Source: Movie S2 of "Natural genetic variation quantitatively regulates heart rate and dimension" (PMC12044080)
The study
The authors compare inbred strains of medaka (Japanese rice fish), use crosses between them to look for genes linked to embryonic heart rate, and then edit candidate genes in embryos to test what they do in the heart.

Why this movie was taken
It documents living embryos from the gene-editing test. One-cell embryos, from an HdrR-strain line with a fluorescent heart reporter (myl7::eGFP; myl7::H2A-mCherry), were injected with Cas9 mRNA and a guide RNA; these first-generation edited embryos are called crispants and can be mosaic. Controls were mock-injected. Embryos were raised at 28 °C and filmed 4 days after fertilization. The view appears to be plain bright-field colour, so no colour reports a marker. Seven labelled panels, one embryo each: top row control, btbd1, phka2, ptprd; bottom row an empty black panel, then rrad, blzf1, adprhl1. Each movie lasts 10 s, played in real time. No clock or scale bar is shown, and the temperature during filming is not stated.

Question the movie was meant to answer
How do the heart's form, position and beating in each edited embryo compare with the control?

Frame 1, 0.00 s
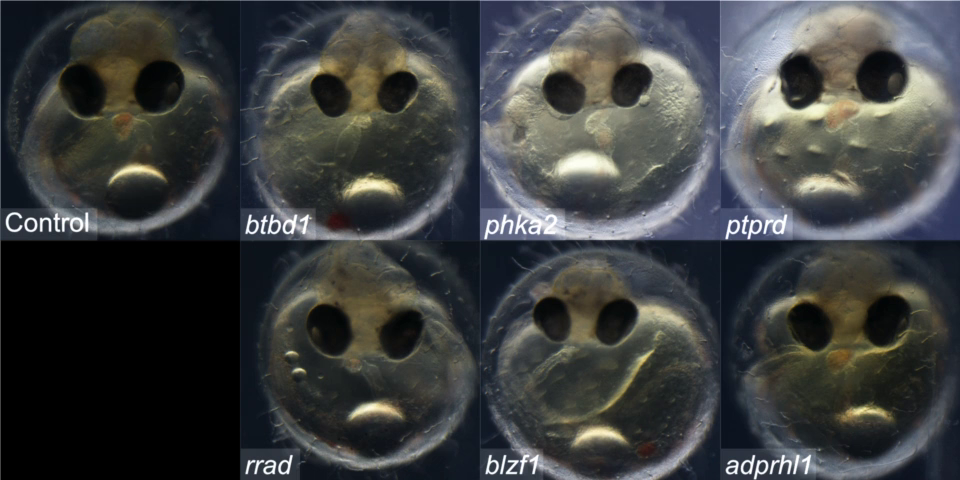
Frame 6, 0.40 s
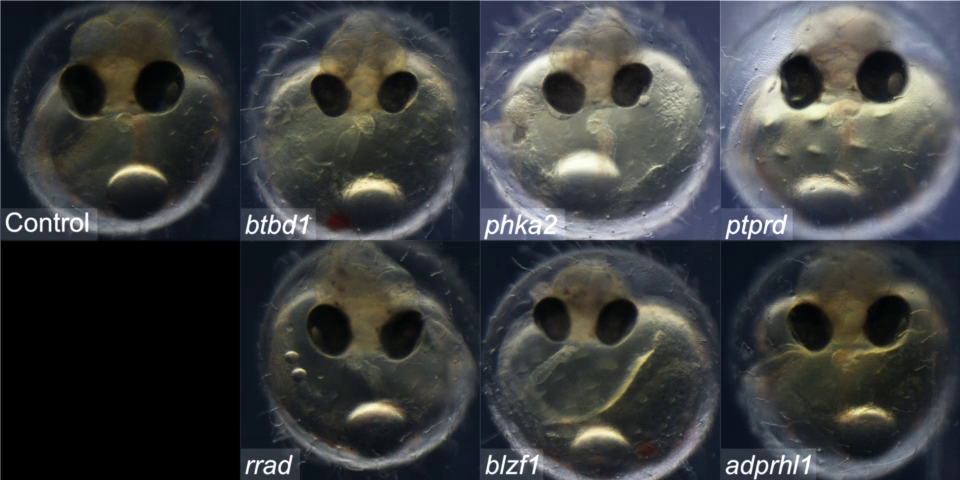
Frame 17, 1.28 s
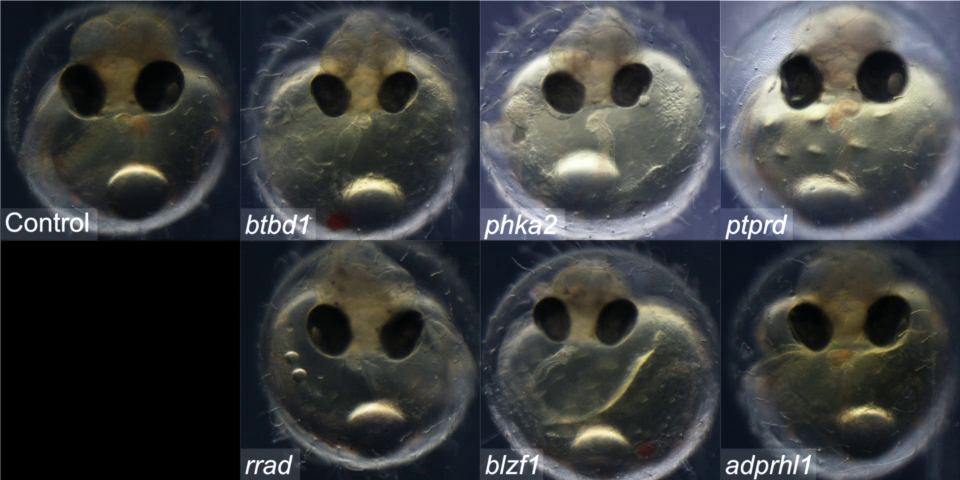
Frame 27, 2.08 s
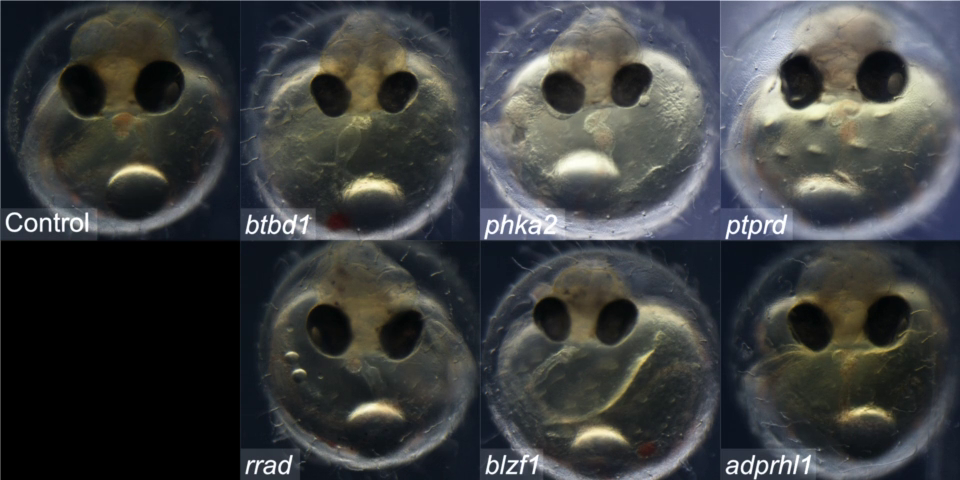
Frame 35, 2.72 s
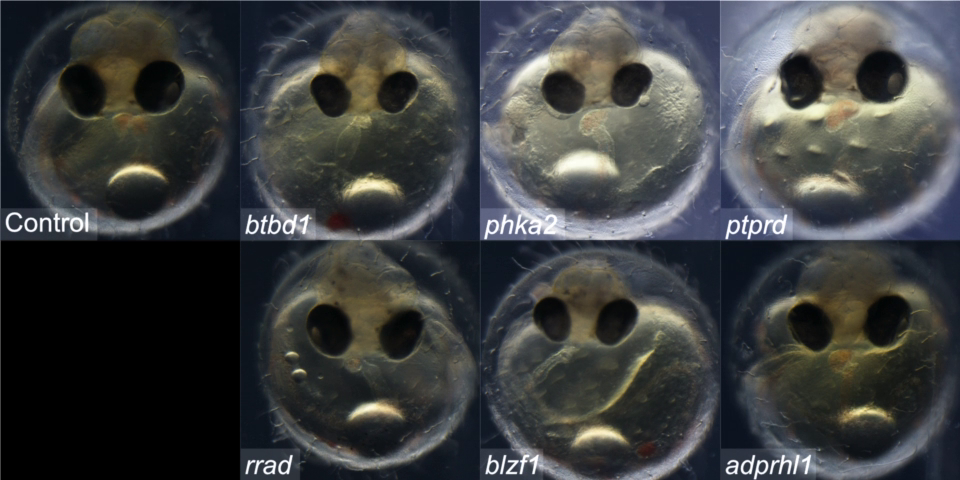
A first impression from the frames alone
The phka2 ventricle is still contracted, not relaxed, when each unanswered atrial beat arrives. Seen in frames: the atrium squeezes about every 0.49 s and the ventricle fills about every 0.98 s. At each missed beat (near 1.20, 3.12-3.20, 4.16, 5.12, 7.12-7.20, 8.08-8.16 and 9.12 s) the ventricle is small and pale, having emptied only about 0.2-0.3 s earlier. Known: a ventricle that simply received no impulse would normally be relaxed and should take some blood passively. Inference: the missed atrial beat lands in a ventricle still in or near systole. That points more to prolonged ventricular activation or recovery (functional 2:1 block) than to a purely weak AV connection, and it narrows the choice the summary left open. Alternatives are a late ventricular beat after a long AV delay, a stiff ventricle that will not fill, or mechanical alternans with 1:1 electrical activity.

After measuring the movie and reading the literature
Phka2 ventricle takes no blood on skipped beats
In one gene-edited fish embryo the heart's lower chamber answers only every second squeeze of the upper chamber, and at all nine unanswered squeezes that could be scored it was at or near its smallest and took in no visible blood, whereas four other skipping hearts filmed by the same lab partly filled at that moment.

No electrical signal was recorded, there is one mosaic phka2 embryo, and filming temperature is unstated. Cause and mechanism are therefore untested; what follows separates what the film shows from what it suggests.

In this heart the atrium squeezes every 0.49 s and the ventricle every 0.98 s. The paper names AV block for rrad, adprhl1 and blzf1 but not here; Figure 5 shows this heart only as a still with a filled ventricle, and Figures 3, S5 and S8 give counts and stills.

The first reader's observation holds. When the unanswered beat arrives, the ventricle has done most of its emptying but about a fifth to a quarter of its area change is still to come. It becomes smaller still in nine of nine cycles (eight at one threshold), then enlarges late in the cycle in nine of nine. Part of that movement may be tugging by the atrium.

Comparison with other skipping hearts adds something. In rrad F0, rrad F2, adprhl1 F2 and irf1 embryos the unanswered squeeze still pushes in about 25-50% of a normal fill, in 30 of 31 beats. The phka2 ventricle takes none in nine of nine. The irf1 rhythm is itself not among the paper's reported blocks.

The inference to prolonged ventricular activation is weaker. Emptying takes 0.41 s, close to 0.38 s in two controls, and control ventricles reach their palest only at 0.53-0.54 s. A beat at 0.49 s would therefore find a normal control ventricle in systole too; the clearer departure from control is the fast atrium. The rrad F0 heart empties more slowly yet refills. In favour of a slow ventricle, two hearts at comparable atrial rates (ptprd and adprhl1 F2) empty in 0.31 s, so phka2 is slow for its atrial rate, although its low ventricular rate could contribute.

I favour rate-dependent 2:1 block with the missed beat falling in late systole (about 45%), with abnormally long activation a minor part (about 12%). AV-canal failure with coincident timing (about 25%), a stiff ventricle and mechanical alternans remain open; the further shrinkage after the missed beat is what a weak hidden contraction would also give.

The nearest opened paper describes 2:1 rhythm with prolonged ventricular repolarization in zebrafish breakdance mutants. What remains new is a 2:1 rhythm in one phka2 crispant and the filling contrast. Voltage mapping in replicate embryos, with cooling to slow the atrium, would decide.

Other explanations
1. AV-canal conduction failure that coincides with end-systole because the atrium is fast (about 25%). For: the paper reports AV block in rrad and adprhl1; absent filling at 0.49 s is expected on timing alone, since controls are still emptying then. Against: adprhl1 F2, with an even shorter atrial interval, does refill (10/10), though its ventricle empties faster.
2. Stiff ventricle, poor AV opening or backward atrial flow (about 12%). For: stretched heart; no filling between conducted beats. Against: it fills within about a frame at conducted beats.
3. Mechanical alternans with 1:1 electrical activity (about 12%). For: after each missed beat the outer edge moves in a further 2-3 px and the area falls in 9/9 cycles. Against: this comes within about 0.1 s of atrial emptying, whereas conducted ejection starts about 0.2 s after it; atrial recoil fits as well. Not excluded at 0.08 s sampling.
4. Late ventricular response after a long AV delay (about 5%). Against: ventricular filling coincides with atrial emptying within 0.03-0.09 s in 7 of 8 timed conducted beats (0.18 s in the other). This times filling, not activation.
5. Artefact (about 1%). Regular cycles, a flat control patch and other rhythms in the same file speak against splicing.

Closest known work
PMC3925185 (opened, passages), nearest: zebrafish breakdance (zerg K+ channel) has prolonged ventricular repolarization and typically a 2:1 rhythm. Same: ventricle answers every second atrial beat. Differs: known channel gene; the passages read say nothing about filling at the missed beat.
PMC5090966 (opened, passages): miR-19b-deficient zebrafish, prolonged ventricular action potentials, drug-sensitised 2:1 block. Differs: voltage recorded there, not here.
PMC12044080 (source, opened): medaka 2:1 block in rrad and adprhl1; phka2 not named.
PMC12678572, PMC7520001, PMC12452063 (not opened): PHKA2 in human liver glycogen storage disease and in flies.
Left as new: a 2:1 rhythm in one phka2 crispant, and the contrast in filling with four other 2:1 hearts. No phka2/AV-block paper appeared in 8 searches, which cover only open papers' titles and abstracts.

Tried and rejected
'Small and pale means contracted': rejected as sole evidence, because the ventricle stays pale until the next conducted fill. Absent filling as proof of prolonged systole: rejected, because control ventricles are also still emptying at 0.49 s. Prolonged systole in absolute terms: not found (0.408 vs 0.38 s). Ventricular tip along vertical lines: too noisy. adprhl1 F0 fold: failed. irf1 emptying times: too scattered. Passive filling at a missed beat as universal: false in phka2.

